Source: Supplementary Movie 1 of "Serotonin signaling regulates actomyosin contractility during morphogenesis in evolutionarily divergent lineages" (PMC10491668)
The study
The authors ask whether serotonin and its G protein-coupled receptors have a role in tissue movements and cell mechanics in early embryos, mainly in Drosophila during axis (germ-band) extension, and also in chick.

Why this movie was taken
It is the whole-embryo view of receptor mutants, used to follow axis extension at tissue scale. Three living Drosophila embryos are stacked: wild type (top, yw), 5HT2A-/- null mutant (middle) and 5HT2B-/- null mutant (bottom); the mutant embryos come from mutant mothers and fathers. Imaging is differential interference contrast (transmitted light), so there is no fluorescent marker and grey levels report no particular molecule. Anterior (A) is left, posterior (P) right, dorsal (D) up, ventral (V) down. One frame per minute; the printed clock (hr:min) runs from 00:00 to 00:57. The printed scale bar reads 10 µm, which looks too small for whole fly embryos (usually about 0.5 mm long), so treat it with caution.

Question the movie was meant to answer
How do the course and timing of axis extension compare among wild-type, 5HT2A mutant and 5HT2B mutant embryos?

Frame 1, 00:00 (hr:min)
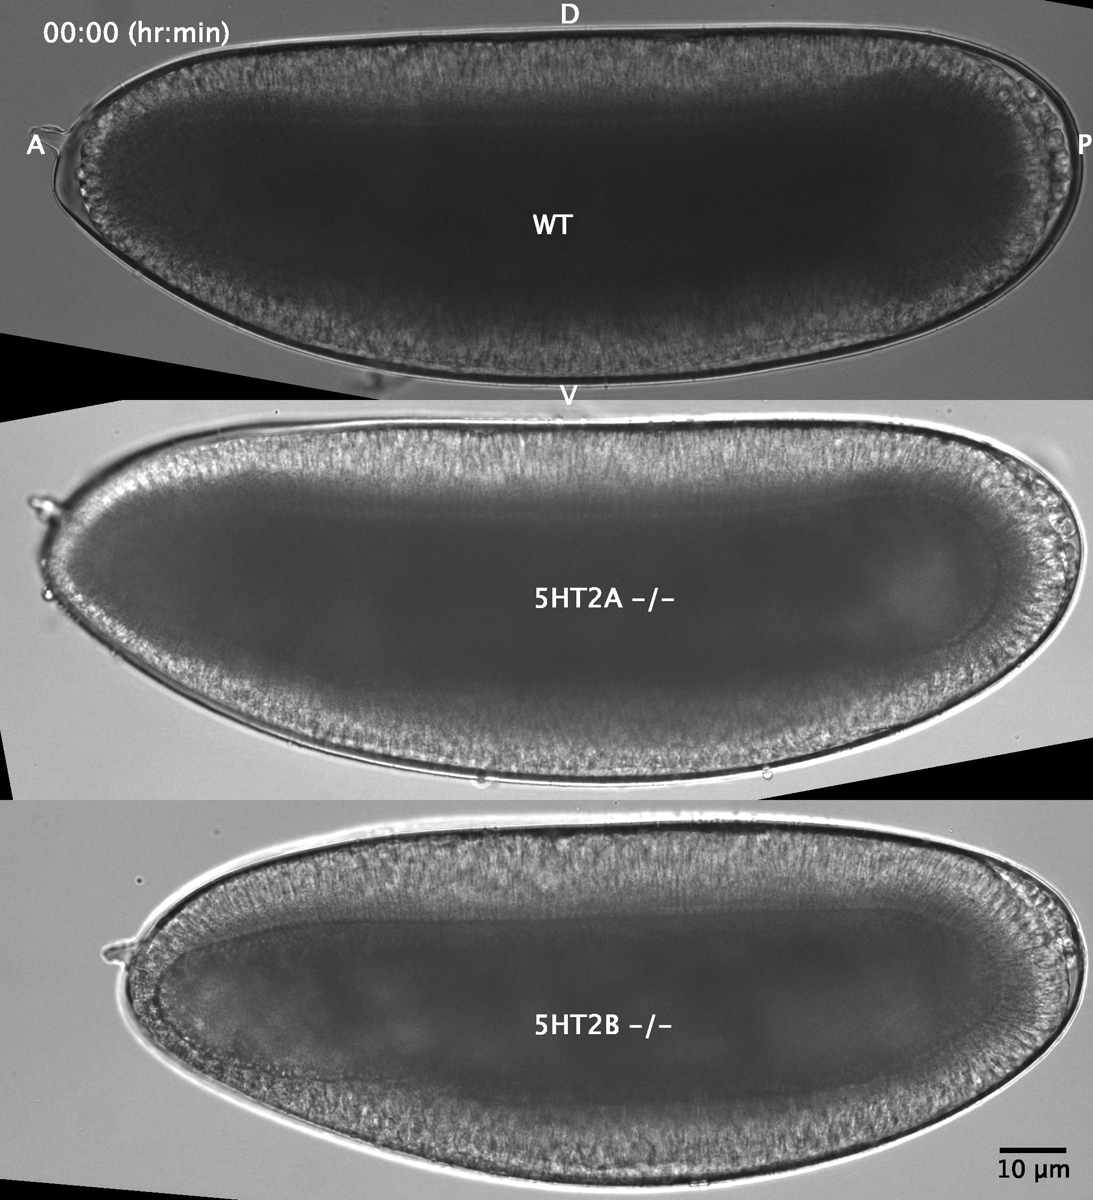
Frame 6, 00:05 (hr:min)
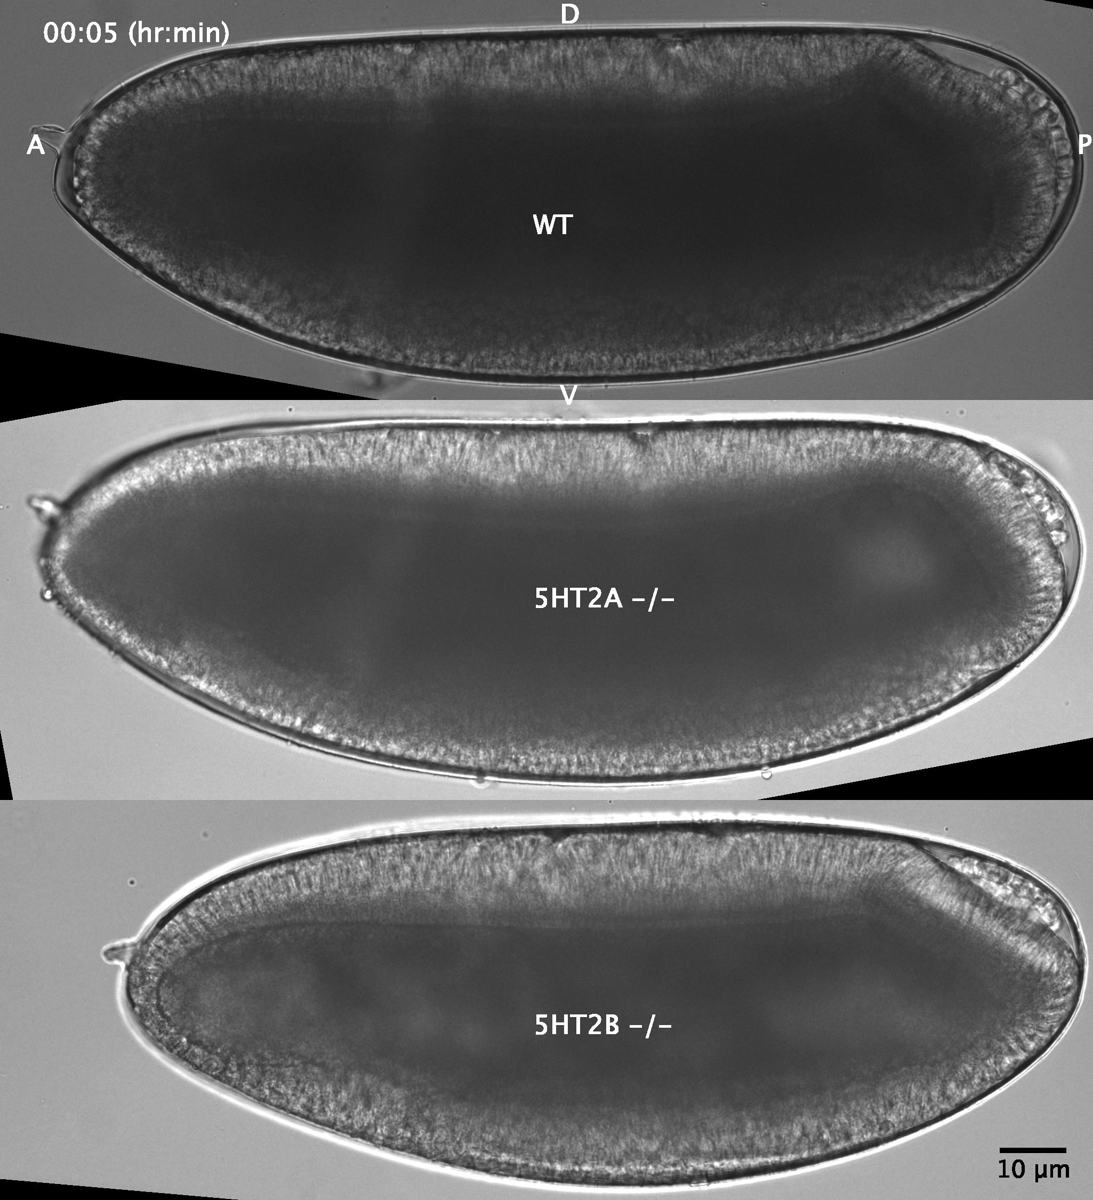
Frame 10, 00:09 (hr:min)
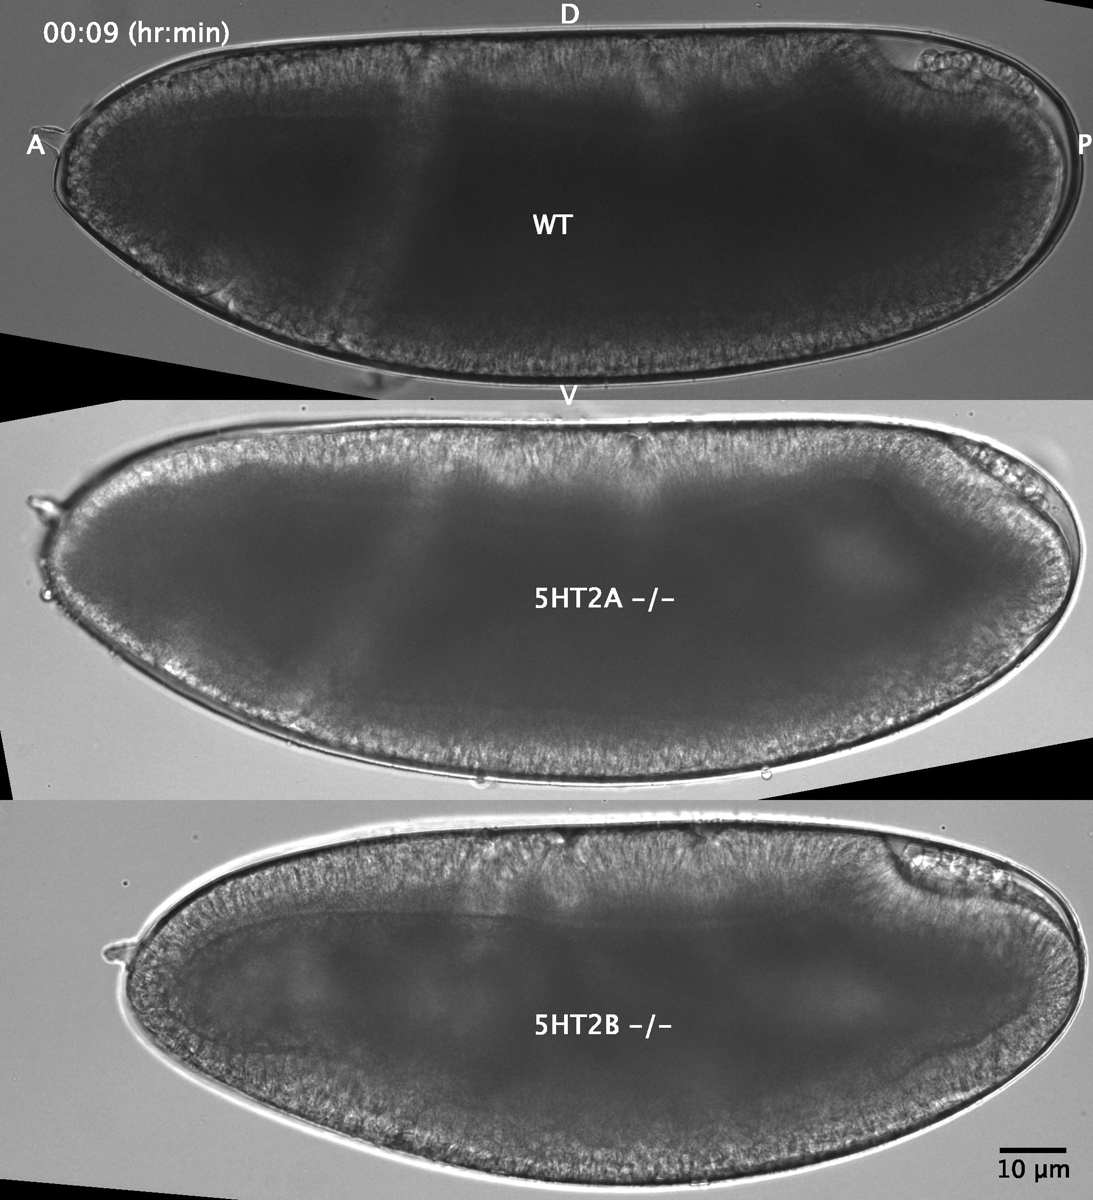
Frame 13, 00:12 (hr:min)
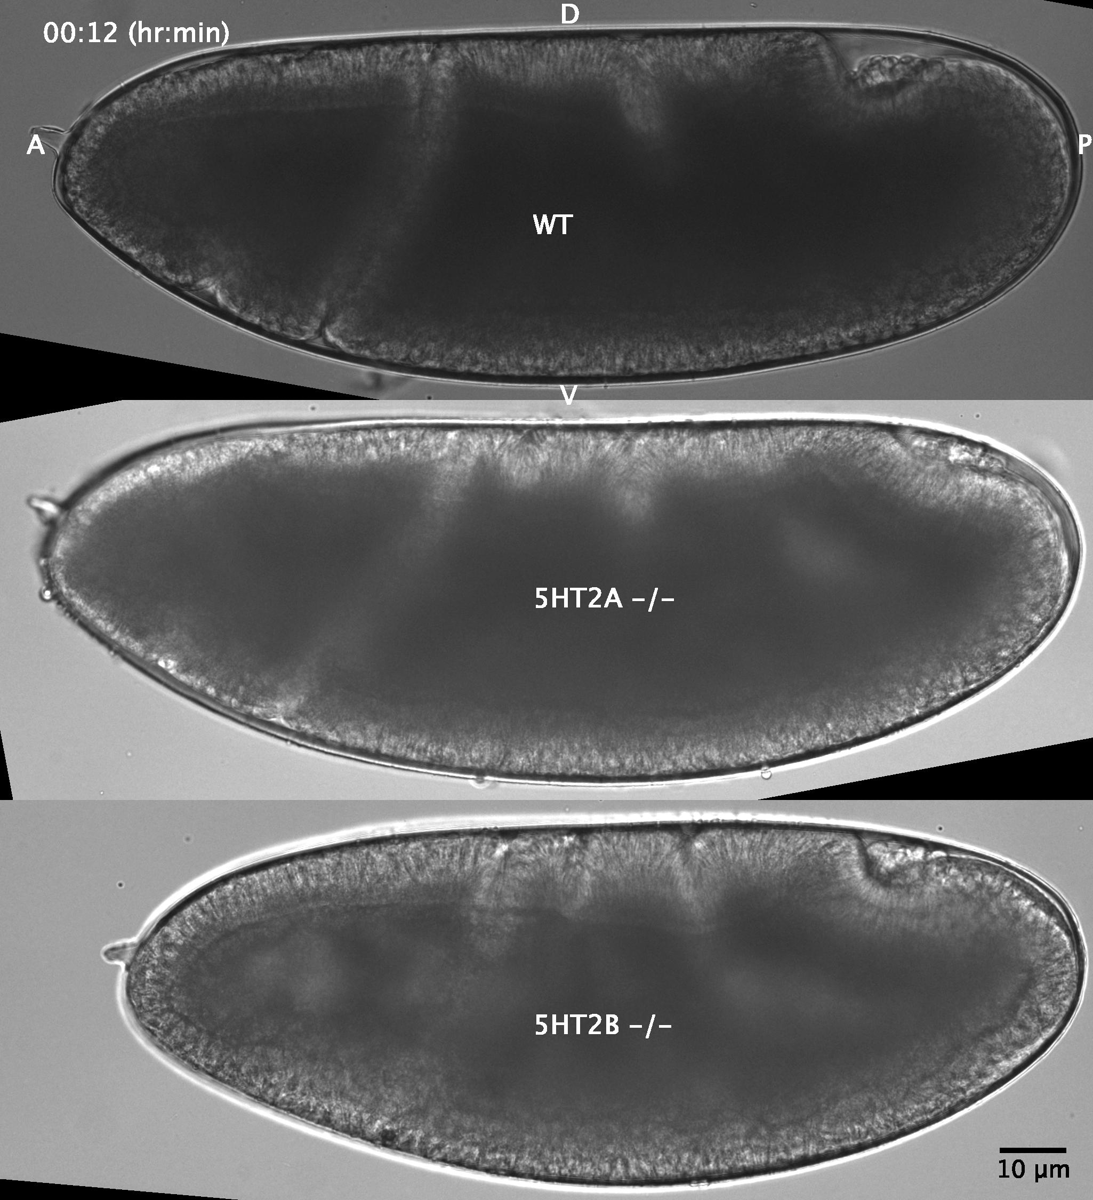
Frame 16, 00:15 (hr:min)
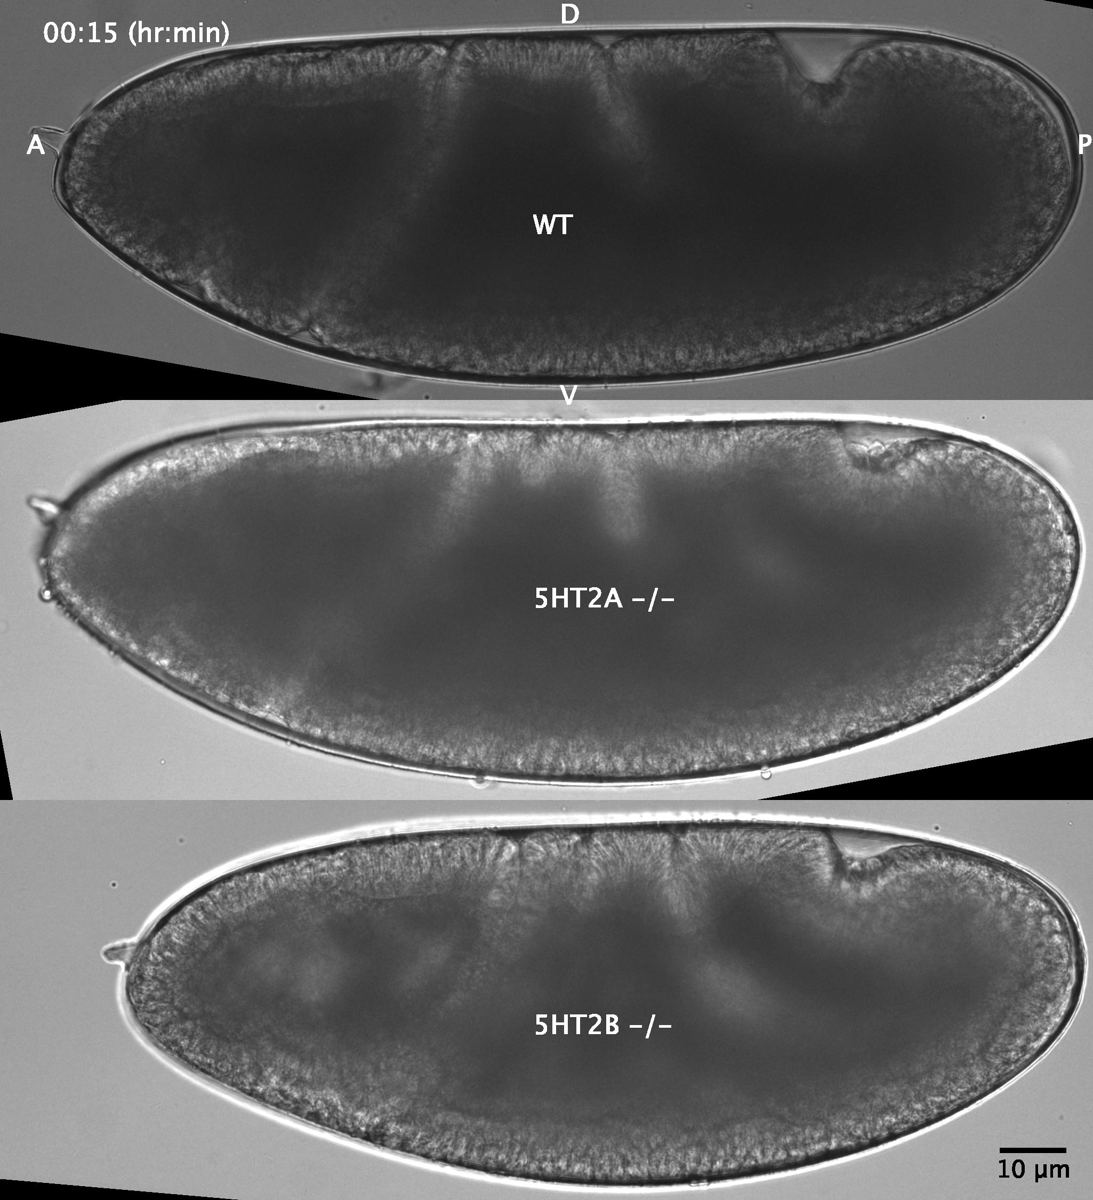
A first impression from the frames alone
The order of head furrow and posterior midgut events differs: 5HT2A-/- is late only at the posterior, 5HT2B-/- early only there. Seen: the oblique cephalic-furrow band appears in 5HT2A-/- at nearly the same clock time as in wild type (about 00:04-00:05), and its dorsal fold also deepens. Its posterior plate nevertheless stays shallow and lipless until after about 00:12. In 5HT2B-/- the plate tilts first, while no clear furrow band is visible until about 00:12-00:15. Established: cephalic furrow and posterior midgut formation start close together in normal embryos, so one can serve as an internal clock for the other. Inference: a single age offset shifts both events together and cannot easily produce either pattern, so the 5HT2A-/- lag may be a local delay in posterior folding or germ-band drive. Roll and yolk opacity could hide the furrow, especially in 5HT2B-/-.

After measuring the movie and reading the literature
Rear gut pocket late in one 5HT2A mutant
In the one 5HT2A-mutant fly embryo filmed, the gut pocket at the rear and the tissue flow around it run roughly 3-6 minutes late while belly folding begins on time and the head furrow is about on time, but the matching claim that the 5HT2B embryo folds early at the rear does not hold.

The test this finding most needs, more embryos per genotype, cannot be run: the movie has one embryo of each, and the two other movies opened show neither event. Everything below describes three embryos.

In normal gastrulation the ventral mesoderm folds in, the cephalic furrow forms and the posterior plate cups and carries the pole cells forward, all within minutes. The first reader used the furrow as a clock and claimed 5HT2A-/- is late only posteriorly and 5HT2B-/- early only there.

The 5HT2A half is partly borne out, in 1 of 1 embryo. Ventral change is half complete at frame 2.6-3.6, against about 3.0 in wild type. The furrow is later than wild type at 2 of 5 depths and earlier at 3 of 5, averaging no offset. The posterior is late by every flow measure used: 9 of 9 measurable ventral comparisons (2.8-5.6 min) and 10 of 10 dorsal ones (2.5-4.7 min). The lip lags about 3-6 min at 0.20 egg length by three traces. Ventral flow does not need the lip in profile, so roll alone is a poor account.

Several measurements cut the other way. At the shallowest depth the furrow is 3.4 min late, as late as the posterior. The ventral signal has a slow tail. The posterior dorsal fold is up to 2.6 min late. Pole cells disappear only about 2 min late. The mutant's dorsal tissue is already creeping forward at frame 1. 'Only at the posterior' is therefore too strong. In the guided trace the lag grows to 10-11 min at 0.44-0.46, which matches the published delay.

The 5HT2B half fails. Its lip is level with wild type or 2-3 min behind at 0.20 egg length, then trails. Its furrow is visible dorsally by 00:06-00:08. What is late is the ventral transition, by about 3.7 min.

The source paper tracks this same contact point and reports 10-12 and almost 15 min delays, using the furrow only to normalise length. Its plot, Supplementary Fig. 1, was not available. Published wild-type spread is about 2 min, smaller than this lag but not safely so for one embryo.

Seen: a posterior lag in one 5HT2A embryo. Untested: genotype effect, and whether endoderm or germ band is slow. It refines a reported delay; age-aligned embryos would settle it.

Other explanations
1) Ordinary embryo-to-embryo scatter, about 40% as the reason for the changed interval (compatible with a real lag in this embryo). For: n=1; WT furrow timing SD 2.2 min (PMC12527948). Against: three WT in PMC4636290 spread only 2 min for endoderm onset.
2) Roll or focal plane, about 25%. For: 2A cup looks shallow; the early traced edge is the pole-cell cap; shallow and deep furrow readings disagree; 5HT2B and 2A clocks disagree among themselves. Against: pole cells are sharp in profile, and ventral flow is also late.
3) Single age offset, about 10% for 2A. For: a shift of about +3 min would fit the shallow furrow reading, dorsal fold and flow together. Against: ventral onset and deeper furrow readings are not late. For 2B, an offset of about 3.7 min fits the ventral clock only.
4) Late mesoderm pull (PMC5264015 cascade): against in 2A, ventral onset is on time, though its slow tail leaves slow completion possible; in 2B the posterior tilts before the ventral transition, opposite to that order, unless roll misplaces the ventral readout.

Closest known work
Nearest opened: PMC10491668 itself (passages). Same: delayed posterior midgut progress in both mutants, same movie. Left as new: only that, in one 5HT2A embryo, the lag is already present early and is not shared by ventral onset.
PMC4636290 (passages): endoderm, mesoderm and dorsal-fold onset relative to germ-band extension in wild type and twist; no serotonin.
PMC5264015 (passages): mesoderm contraction precedes and triggers posterior endoderm myosin; no serotonin.
PMC12527948 (passages): cephalic furrow timing against germ-band extension in wild type and head-patterning mutants; no serotonin.
Memory only, not found in PMC: Colas et al. 1999 on serotonin synchronising ectoderm extension with gastrulation movements; a lead, not a test.

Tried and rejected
'2B early at the posterior': not early in either lip trace. '2B without furrow until 00:12-00:15': dorsal part visible by 00:06-00:08. My first-draft claim that 2A catches up to a 2 min lag: weakened, since unguided traces give 3.7 min at 0.35; dropped as a finding. Rigid drift and repeated frames: none. Unguided shallow lip trace: failed for 2A and 2B. Ventral windows x 550-700 and 620-770 noisy in first frames, not used for onset. Dorsal comparisons at 4 px/min excluded because 2A starts above that speed. 2A dorsal-fold band at depth 145-175: contaminated by the printed label.

